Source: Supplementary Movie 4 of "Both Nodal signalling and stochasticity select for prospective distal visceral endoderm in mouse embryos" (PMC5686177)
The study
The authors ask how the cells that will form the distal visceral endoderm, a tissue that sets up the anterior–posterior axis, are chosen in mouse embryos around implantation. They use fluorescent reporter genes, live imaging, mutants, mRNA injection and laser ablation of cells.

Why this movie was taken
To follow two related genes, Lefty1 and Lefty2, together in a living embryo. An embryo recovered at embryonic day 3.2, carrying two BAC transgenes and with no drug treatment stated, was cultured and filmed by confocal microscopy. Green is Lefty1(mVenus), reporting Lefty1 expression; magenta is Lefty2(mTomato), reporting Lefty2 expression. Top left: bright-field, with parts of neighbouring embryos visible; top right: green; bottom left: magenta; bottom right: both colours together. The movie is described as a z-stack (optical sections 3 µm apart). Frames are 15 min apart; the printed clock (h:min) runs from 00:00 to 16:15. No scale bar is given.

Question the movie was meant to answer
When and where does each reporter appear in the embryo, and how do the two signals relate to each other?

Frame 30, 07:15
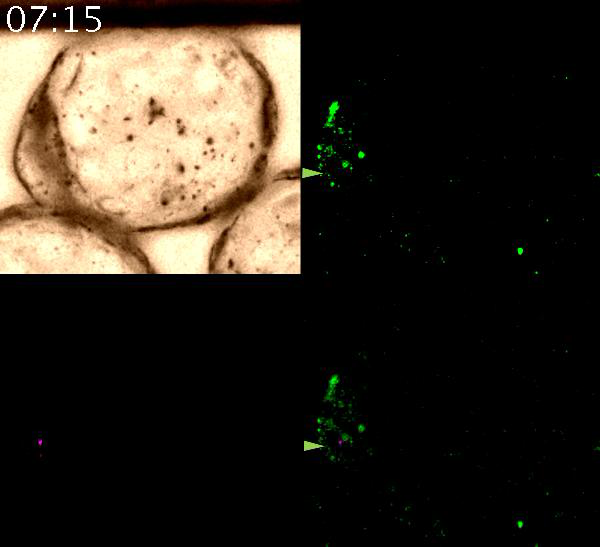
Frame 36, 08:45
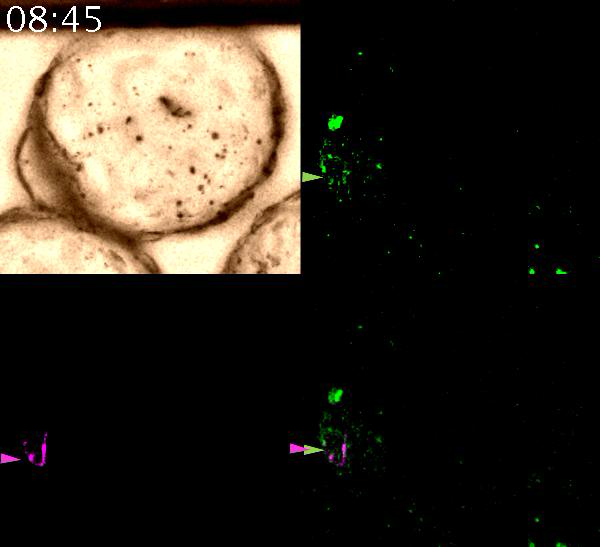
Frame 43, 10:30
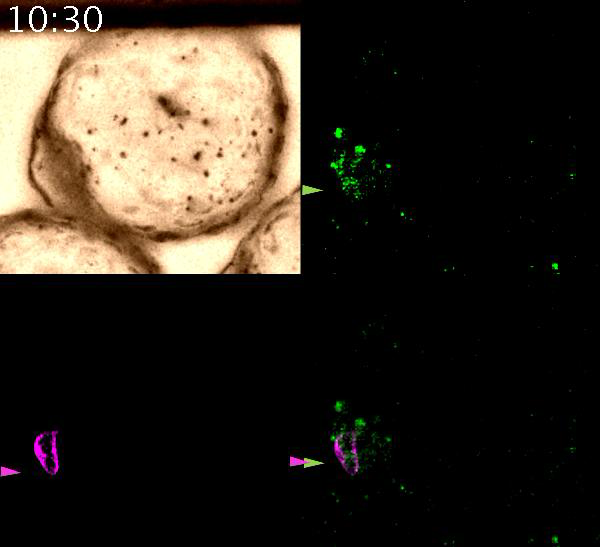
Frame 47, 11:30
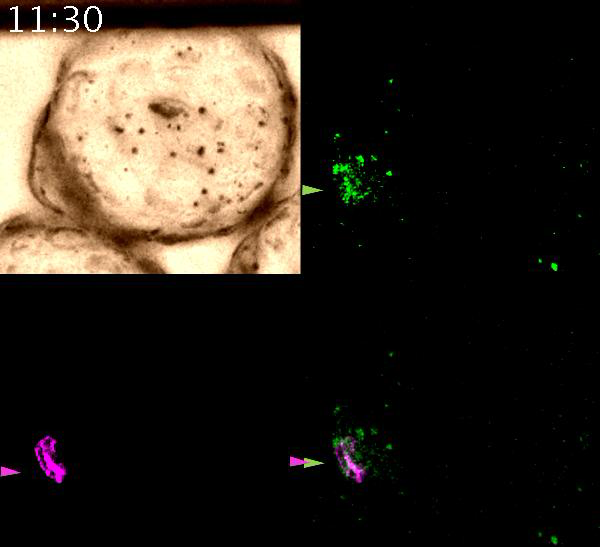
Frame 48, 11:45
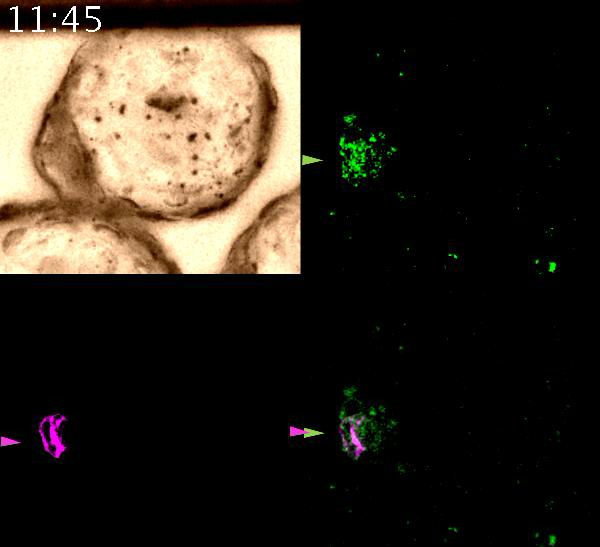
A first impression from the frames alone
Scattered Lefty1 signal narrows toward one site while Lefty2 never clearly appears elsewhere. Seen: early Lefty1 signal is spread across the ICM end. From about 10:30 it rises mainly at the Lefty2 site, other bodies fade, and by 13:15 most strong Lefty1 lies on the Lefty2 outline. Lefty2 stays at this site for about eight hours, later as two joined compartments. Known: Lefty proteins are secreted Nodal inhibitors. Inference: the first cell to respond strongly could suppress responses in its neighbours, so that a variable pattern resolves to one clone. Debris clearance, rolling and detection limits could imitate this narrowing, and residual cavity-side Lefty1 argues against complete exclusion.

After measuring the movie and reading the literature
Scattered green bodies fade; one Lefty site brightens
In one filmed mouse embryo the green Lefty1 signal ends up concentrated at the single Lefty2-positive site, but half of the scattered green had faded hours before that site existed (a neighbouring embryo faded too), so the movie cannot tell whether one cell switches its neighbours off.

What the movie cannot show comes first: no test here identifies the early green bodies, tracks cells, or removes the Lefty2 site, so the cause of the narrowing is untested. This is one embryo.

The narrowing itself is real. Green inside the Lefty2 outline rises from 6% of ICM-end signal at frame 33 to 53% at 45 and 96% at 63. Because that outline grows, I repeated it with a fixed area: inside rises about sevenfold and outside falls by more than a third between frames 30-34 and 48-52. Lefty2 is detected in 36 of 66 frames, from frame 30, at one lasting site; four detached specks each last a single frame.

The fading has two phases. First, ICM-end green halves between 01:30 and 04:15, three hours before Lefty2. Green bodies in the neighbouring embryo fade over the same hours. A Lefty2-positive cell that does not yet exist cannot cause this; bleaching or clearance could. Second, after a plateau or slight rise, green outside the fixed area halves again from frames 30-34 to 45-47, while the neighbour's stays flat or rises. That late phase has the order that inhibition predicts, and it counts against a pure background explanation.

Other evidence is mixed. The early objects are compact blobs; later signal outlines a cell. Green bodies appear in 87 of 94 frames with Nodal receptors inhibited, but that green is a different transgene; with the same Lefty1 reporter, Movie 3 is blank until frame 16 of 20. None of the three other movies shows scattered signal narrowing. From frame 48 Lefty1 rises transiently on the cavity side, outside the Lefty2 outline, which is against simple exclusion, but it begins at a view shift.

My best reading, about 60%, is fading bodies plus local induction of both genes in one cell or small cluster; inhibition contributing to the late phase is about 25%.

The hypothesis is the authors'. They report shared cells in 6/10 embryos and different cells in 4/10, replacement after ablation in 8/8, and more Lefty1 cells in mutants (7-16 in 6 double mutants against 3-6 in 7 controls), and they draw the inhibition model. Supplementary Fig. 4c shows this embryo at three times without marking the early bodies, and by E4.5 several cells express Lefty2. Their data support Lefty restricting cell number at E4.5; this movie neither proves nor refutes it at E3.5. What is left as new is a caution: early green bodies here should not be counted as competing Lefty1 cells without a control.

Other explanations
A. Lefty-mediated inhibition of neighbours contributes to the late narrowing (about 25%). For: outside green halves after Lefty2 onset with a fixed area, and the neighbour embryo does not match it then; paper's mutants. Against: it cannot explain the earlier fade unless Lefty1 acted before 07:15; cavity-side Lefty1 rises beside the brightest site. The reporter does not show Lefty protein.
B. True Lefty1 reporter in dying cells or debris lost by turnover (about 10%). For: ablated cells leave fluorescent membrane debris. Against: no clear cell outline before about 07:15.
C. Rolling, refocus or bleaching as main cause (about 5%). For: shifts at 48 and 59-60; bleaching could explain the shared early fade of both embryos. Against: site green rises while outside falls in frames 33-47, before any shift.
D. Bleed-through: unlikely.

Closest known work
PMC5686177 (source; opened) is nearest: same mechanism, with ablation and mutants done on Lefty1+ cells. Left as new: only the timing measurement for this embryo, a caution and not a biological finding. The first Lefty2+ cell was not specifically ablated.
PMC6303393 (opened): synthetic Nodal-Lefty circuit in HEK293 cells; same activator-inhibitor logic, but domains grow and then stop, not an embryo.
PMC8085119 (opened): apoptotic cells in mouse blastocysts engulfed by neighbours; debris clearance, no Lefty.
PMC4216468 (opened): review of asymmetric Lefty1/Cer1 in the blastocyst; no Lefty2 imaging.
PMC5720593 (not opened; abstract): zebrafish development possible without Lefty feedback.

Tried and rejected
My first version said the narrowing mainly reflects fading independent of Lefty2 and that green fell elsewhere in the same embryo. A fixed-area test and overlay corrected both: a second, post-Lefty2 fall exists, and the comparison green is in the neighbouring embryo. Whole-ICM spread was dominated by specks and arrows. Compact-body counts did not separate debris from bright walls after frame 47. Bleed-through and rolling rejected as sole causes. Literature search for autofluorescent blastocyst bodies gave no match.

